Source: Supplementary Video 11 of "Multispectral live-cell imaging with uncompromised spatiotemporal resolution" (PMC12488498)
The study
The authors build an eight-camera detection module and a spectral unmixing algorithm for fluorescence microscopes, and test them on living cells carrying different numbers of fluorophores.

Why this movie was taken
It is a two-colour test on a light-sensitive sample with fast three-dimensional movements, living Dictyostelium discoideum amoebae (strain HM3478, derived from Ax2) in a medium that maintains macropinocytosis, the uptake of fluid in cups. The cells express PH-PkbE-eGFP, a reporter for the lipid PIP3 (blue, left panel), and LifeAct-mCherry, a reporter for actin (orange, middle panel). The right panel is the merge, where strong overlap looks white. Both colours were recorded simultaneously on an oblique-plane light-sheet microscope, at about two volumes per second. The printed clock runs from 0 to 19 s over 40 frames. How each volume was turned into a flat image is not stated in the text available, nor is the length of the scale bar.

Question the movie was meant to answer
Where are PIP3 and actin in these cells, and how do their distributions and the cell's shape change over time?

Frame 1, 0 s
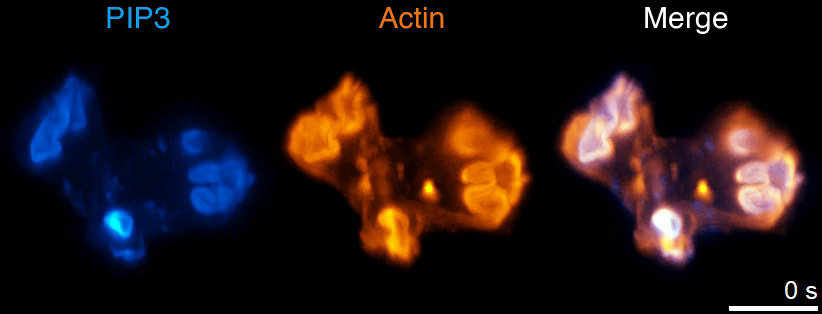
Dictyostelium amoebae feed by macropinocytosis, raising actin-rich cups from their surface that close over gulps of medium. From other work, active Ras and PI3-kinase build a PIP3 domain that fills the cup interior, while SCAR/WAVE and Arp2/3 drive actin polymerisation around its edge, pushing up a wall that an actin scaffold supports from lip to base (PMC7614961). After sealing, the vesicle keeps its actin coat and PIP3 for some seconds, then loses both (PMC7616836). Here the PH domain reports PIP3 and LifeAct reports F-actin, so simultaneous recording can test how closely lipid and cytoskeleton follow each other as cups change shape.

The system is already busy: several protruding lobes carry PIP3-rich folds and loops at once, separated by a PIP3-poor body, although I cannot tell whether this is one large cell or several in contact. In one lobe, two paired rounded pockets are not isolated: their PIP3 runs on outward as a continuous sheet to an actin-rich outer rim, as it would in cups whose interior still reaches a lip. A separate third pocket sits beside them. Actin lines these folds but also spreads into cortex with little PIP3. One small lobe holds a compact, exceptionally PIP3-rich structure beside dense actin, perhaps a narrowing cup or a recently internalised vesicle. An isolated actin focus in the body lacks matching PIP3; it may be an adhesion, an endocytic structure, or the kind of actin focus at which new PIP3 domains start (PMC7614961). A single flattened view cannot show which pockets are still open.

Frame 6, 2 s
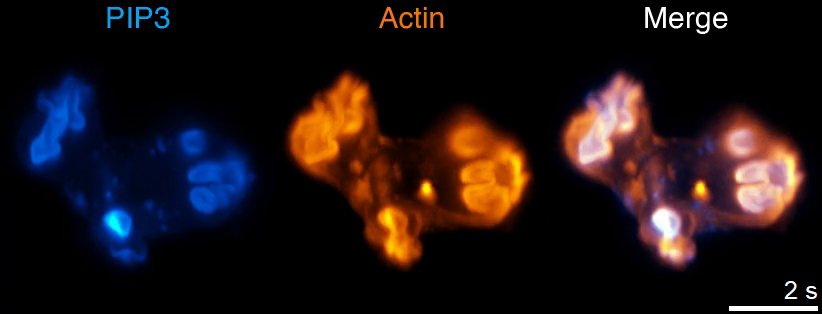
The cups are beginning to give up signalling membrane at their outer edge while the upper lobe crumples its ruffles. Beyond the paired pockets, the PIP3 sheet that reaches the outer rim thins within 2 s, most clearly outside the lower pocket, yet the rim's actin does not weaken and locally intensifies. PIP3 loss and actin loss are therefore not tied together here. Probably PIP3 at the edge is being broken down, for instance by PTEN, which in other work covers the membrane around cups (PMC7614961), although membrane moving inward or tilting could also dim it. The inner parts of both pockets keep PIP3 and actin.

In the upper lobe, opposite the compact PIP3-rich structure, the folds become more sharply creased and a small hook of PIP3-bearing membrane starts to stand out from the outer flank, while the rounded, PIP3-poor bulge below it begins to draw in. PIP3 and actin bend together along the folds, which suggests that existing signalling membrane is being reshaped with no new patch needed.

The compact structure stays strongly PIP3-rich. In the body, the isolated actin focus persists almost in place and still lacks matching PIP3, which strengthens the case for actin assembly independent of a detectable PIP3 patch.

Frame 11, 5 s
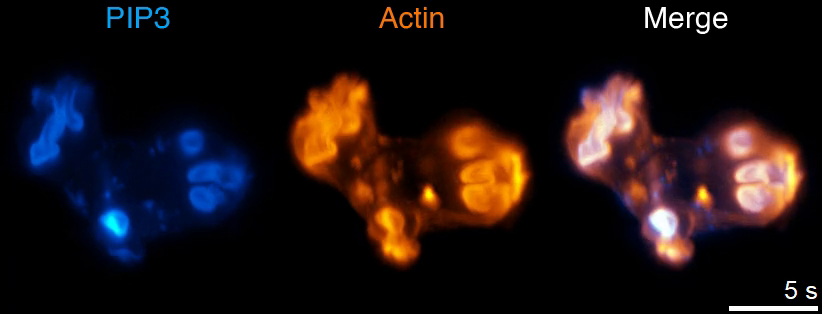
The paired cups keep withdrawing PIP3 from their outer rim, and the actin there outlasts it. Over about 3 s the PIP3 sheet beyond the lower pocket shrinks to a faint tongue, and the sheet beyond the upper pocket fades at the rim and draws back toward it, while rim actin reaches about its strongest. In other work PIP3 domains hold steady or shrink slightly as cups close, and leftover surface PIP3 fades after lip closure; a failing cup also loses PIP3 first and its actin afterwards (PMC7614961). Closure and failure of the outer part both fit, and the flattened view cannot separate them. The inner pockets keep both markers.

The upper lobe is slimming overall as its rounded outer bulge pulls in, but on the upper part of that flank the small PIP3 hook unfurls into a thin branch that fills what was a notch, with actin beneath it. Signalling membrane and cytoskeleton advance there together with no delay I can resolve, so Arp2/3-driven growth is probably pushing out membrane that already carries PIP3, although tilting of an existing sheet could look similar.

In the small lobe the compact structure stays PIP3-rich while the weak PIP3 fold at the lobe tip dims. The isolated actin focus wanders, ending slightly nearer the cell margin and still without matching PIP3; this makes a fixed adhesion less likely without excluding it.

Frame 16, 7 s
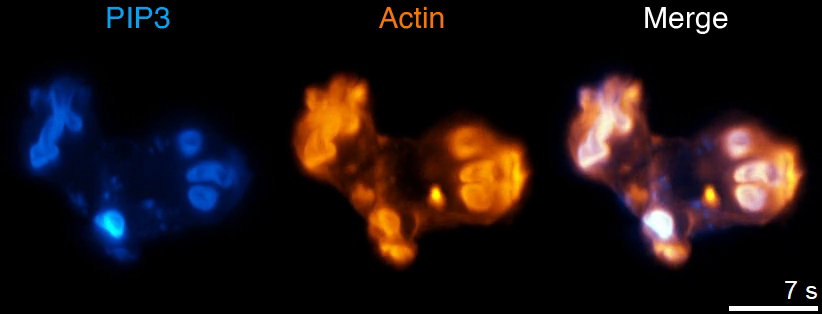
The lower of the paired pockets becomes a separate PIP3 compartment. At about 5-6 s the last tongue of PIP3 linking it toward the outer rim disappears, leaving a smooth rounded outline, and over the same seconds the upper pocket's PIP3 pulls back from the rim into a curved, bean-like shape. Rim actin remains strong after its PIP3 has largely gone, and actin fills the formerly actin-poor gap between upper pocket and rim. This is what cups sealing beneath an actin-rich lip would look like, and extinction of leftover surface PIP3 is known to follow such closure (PMC7614961), but failure of the outer cup membrane would look similar and sealing itself is not resolved. The pockets keep both markers.

Two faint actin patches in the body, one elongated and one punctate, fade over about 2 s, the elongated one almost completely; they probably disassembled, although moving in depth could also dim them. The isolated bright focus drifts toward the lobe with the paired pockets, still without matching PIP3, which further weakens the case for a fixed adhesion.

The compact PIP3-rich structure shifts sideways toward the outer flank of its lobe, where a PIP3-poor actin bulge has drawn in, and looks more evenly filled as its hooked actin band becomes a rounder outline. That could be a cup narrowing or a vesicle rounding up. The upper lobe goes on slimming.

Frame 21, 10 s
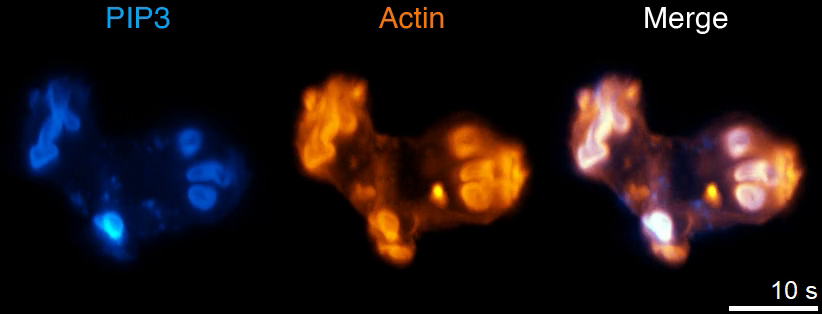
The outer rim beyond the paired pockets now loses actin, several seconds after it lost most of its PIP3. The brightest rim actin shrinks to about half its former area over this interval, while the lower pocket, already separate in PIP3, and the upper pocket keep both markers. With its PIP3 domain gone, the rim probably no longer recruits the activators that sustained polymerisation there, so existing filaments turn over without replacement; tilt of the rim could contribute. In this part of the cell the lipid changed first and the cytoskeleton is following, which is an order in time and not proof that one drives the other.

In the upper lobe, where PIP3 changes little over these seconds, a fairly even actin mass resolves into sharper ridges that follow the PIP3 folds. Actin can therefore also reorganise within a nearly constant lipid pattern.

The compact structure remains strongly PIP3-rich, and its actin brightens on the side facing the lobe tip, where the weak PIP3 fold has become faint. This local reinforcement could help squeeze a cup neck or push a vesicle, but neither closure nor inward transport is visible.

The isolated actin focus nearly stalls, ending slightly farther from the nearby margin. Its drift was not sustained, which weakens any case for directed transport.

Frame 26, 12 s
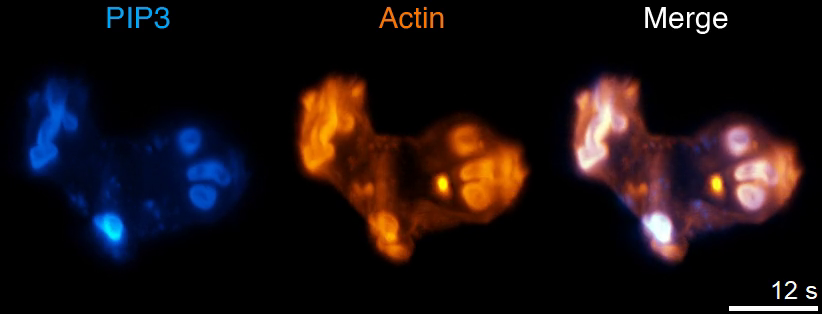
Actin is leaving the outer rim beyond the paired pockets, whose strongest signal is gone by about 12 s, while the pockets behind it keep PIP3 and actin. Bleaching does not explain this, because the actin ridges of the upper lobe hold or gain over the same seconds. Selective disassembly of a rim that has already lost its PIP3 is the likelier reading. The separate third pocket also loses some actin with no matching loss of PIP3, and at about 11 s a small actin spot begins to appear beside it. The tip of the small lobe dims as well.

The isolated actin focus moves away from the nearby margin, inward and slightly toward the paired pockets, and looks larger near the end of the interval. I cannot call this growth: its apparent size has fluctuated throughout and tends to rise whenever it lies farther from the margin, so movement in depth may be changing how much of it is captured. Its dimmer side keeps pointing toward the margin as before, even though it is now moving away from it. There is still no matching PIP3.

The compact structure keeps its PIP3 and the actin spot on its tip-facing side, with no visible closure or inward transport.

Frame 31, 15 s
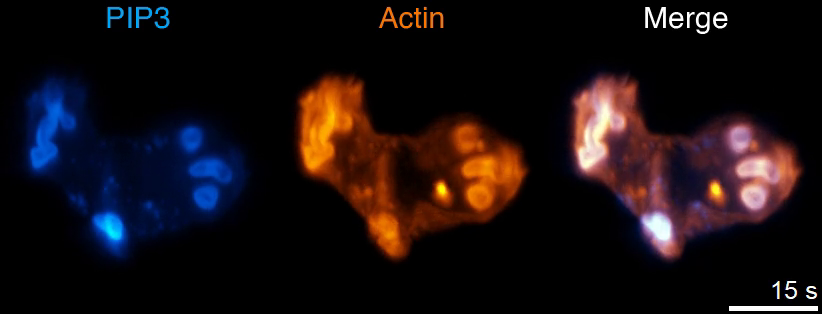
The paired pockets are becoming more separate, rounded compartments as the actin joining them to their surroundings thins. The lower pocket, already cut off from the rim in PIP3, now draws away from its upper neighbour and rounds up over about 3 s, and the actin between it and the outer rim dims. A cup that has sealed, or nearly sealed, would probably relax into this shape as rim actin disassembles, but the flattened view cannot show closure. Both markers remain on the paired pockets, so most of the actin loss is around them. The separate third pocket is different: its actin weakens further while its PIP3 holds, which could be the start of coat loss or the thinning of actin-rich cortex above or below it.

The isolated actin focus reverses course: it drifts away from the pockets until about 14 s, then swings back and toward the nearby margin within about a second. Its dimmer side faces the margin throughout, whichever way it moves, so this asymmetry is not a comet tail left by propulsion. A tethered or jostled actin-coated structure fits better, and an elongated assembly seen in projection would also show a fixed dim side. It still lacks matching PIP3.

The compact structure stays PIP3-rich as its local actin spot softens.

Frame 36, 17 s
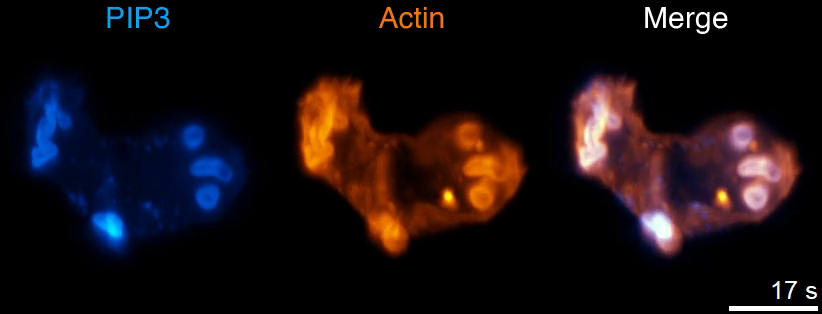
The amoebae are rounding up their PIP3-lined compartments and drawing in the small lobe. The lower of the paired pockets, and the separate pocket beyond the upper one, show PIP3 as rings around darker centres. This fits fluid-filled lumens bounded by signalling membrane, though a cup seen end-on would look the same. All still carry actin, but the separate pocket has continued to lose it while keeping most of its PIP3. If that pocket has sealed, this would be partial uncoating ahead of lipid breakdown; loss of overlying cortical actin could give the same picture. The small actin spot beside it grows stronger.

The small lobe shortens slightly and its tip becomes blunter, perhaps because cortical contraction now outweighs actin-driven protrusion. Its compact structure stays strongly PIP3-rich, although its brightest part is shrinking a little, so the lobe can withdraw without losing that signal.

The isolated actin focus keeps moving toward the nearby margin and the lower pocket and looks smaller. Because its apparent size tends to fall whenever it nears the margin, net disassembly cannot be told from movement in depth. A faint actin patch between the upper and small lobes also fades, consistent with rapid turnover in the body.

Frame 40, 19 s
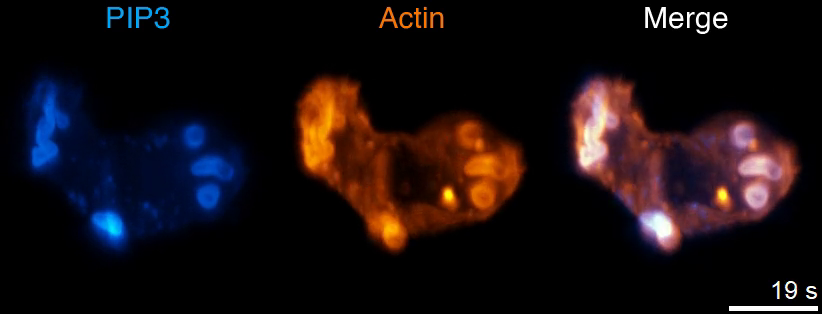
The amoebae concentrate actin at one compact site while their large PIP3-lined compartments hold. In the small lobe, actin beside the PIP3-rich structure gathers into a brighter core over about 2 s, with no matching rise in PIP3, which if anything fades slightly. Local polymerisation is probably resuming, perhaps around a narrowing cup or a vesicle, although compaction of existing filaments as the lobe stays blunt could look similar.

The isolated actin focus edges toward the nearby margin, then returns, ending larger. Size and position again change together, so this may be depth as much as renewed assembly. Its back-and-forth motion around a persistent pool favours a tethered or jostled structure over steady transport, and it still lacks matching PIP3.

The paired pockets keep both markers to the end, and the separate pocket keeps PIP3 with clearly less actin than at the start, so partial uncoating there is possible but no closure is proven. Across 19 s neither marker is simply the faster one: PIP3 left the outer rim first and actin followed seconds later, whereas in the upper folds, the compact structure and the body actin was rearranged or assembled with little change in PIP3.

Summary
Dictyostelium macropinocytosis couples a signalling membrane to a force-generating cytoskeleton. From other work, PIP3 domains define cup interiors, actin raises their walls, and cups close when their PIP3 domain stops expanding (PMC7614961). Here several PIP3-rich structures coexist, divided by a PIP3-poor body, in one amoeba or several touching.

The clearest sequence is at the paired pockets. At 0 s their PIP3 continues outward to an actin-rich rim. From 0 to about 7 s that outer PIP3 disappears, and at about 5-6 s the lower pocket is left as a separate PIP3 compartment. Rim actin stays strong until about 8 s, then collapses, mostly by 15 s; the lower pocket then draws away from its neighbour and rounds up. This order fits cups closing and leftover surface PIP3 being extinguished, but also failure of the outer cup, in which PIP3 is known to fade before its actin (PMC7614961).

The upper lobe slims mainly from 0 to 9 s as its outer bulge draws in, while a PIP3-bearing branch unfurls on its flank. The small lobe shortens, mostly between 10 and 19 s, while its compact PIP3-rich structure persists with slight late fading. In the body, an actin focus moves back and forth without matching PIP3, ending somewhat nearer the pockets.

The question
The movie answers this partly. Location is clear: PIP3 concentrates in folds, pockets and one compact structure, whereas actin shares these but also occupies rims, cortex and an isolated focus (0, 10 and 19 s).

Change over time is also visible. PIP3 leaves the pocket lobe's rim before actin does (0, 5, 7 and 15 s), the upper folds reshape as their lobe slims (0, 5 and 10 s), and the small lobe withdraws (10-19 s). Bleaching is not the main cause, because upper-lobe actin ridges hold while rim actin falls, and PIP3 in the third pocket holds while rim PIP3 falls.

The movie does not settle which pockets are open, whether any seal, or whether PIP3 loss causes the later actin loss. Flattening hides depth and 19 s is short.

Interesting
First, the separate third pocket loses actin through the second half while its PIP3 stays nearly constant, and a small actin spot appears beside it at about 11 s and strengthens to the end. It may be a sealed macropinosome shedding its coat, with an endocytic patch or tether site beside it, or actin-rich cortex over it may simply thin. I am confident of the change and unsure of the cause. Full volumes with fluid dextran, and Arp2/3 and clathrin reporters, would help.

Second, a weak PIP3 fold at the small lobe's tip fades steadily from the start and is faint by 10 s, while the compact structure nearby stays strong. The fold may be leftover cup membrane whose lipid was broken down, or membrane that merged or tilted away. My confidence is high for the loss and low for the cause. Volume tracking with an active-Ras reporter, and PTEN or Dd5P4 mutants, could test this.

Third, small PIP3-positive puncta persist in the body, mostly without comparable actin. They could be internalised vesicles that have already uncoated, or small surface structures. I am confident they exist but unsure what they are. Fluid dextran and a plasma-membrane marker would separate these options.

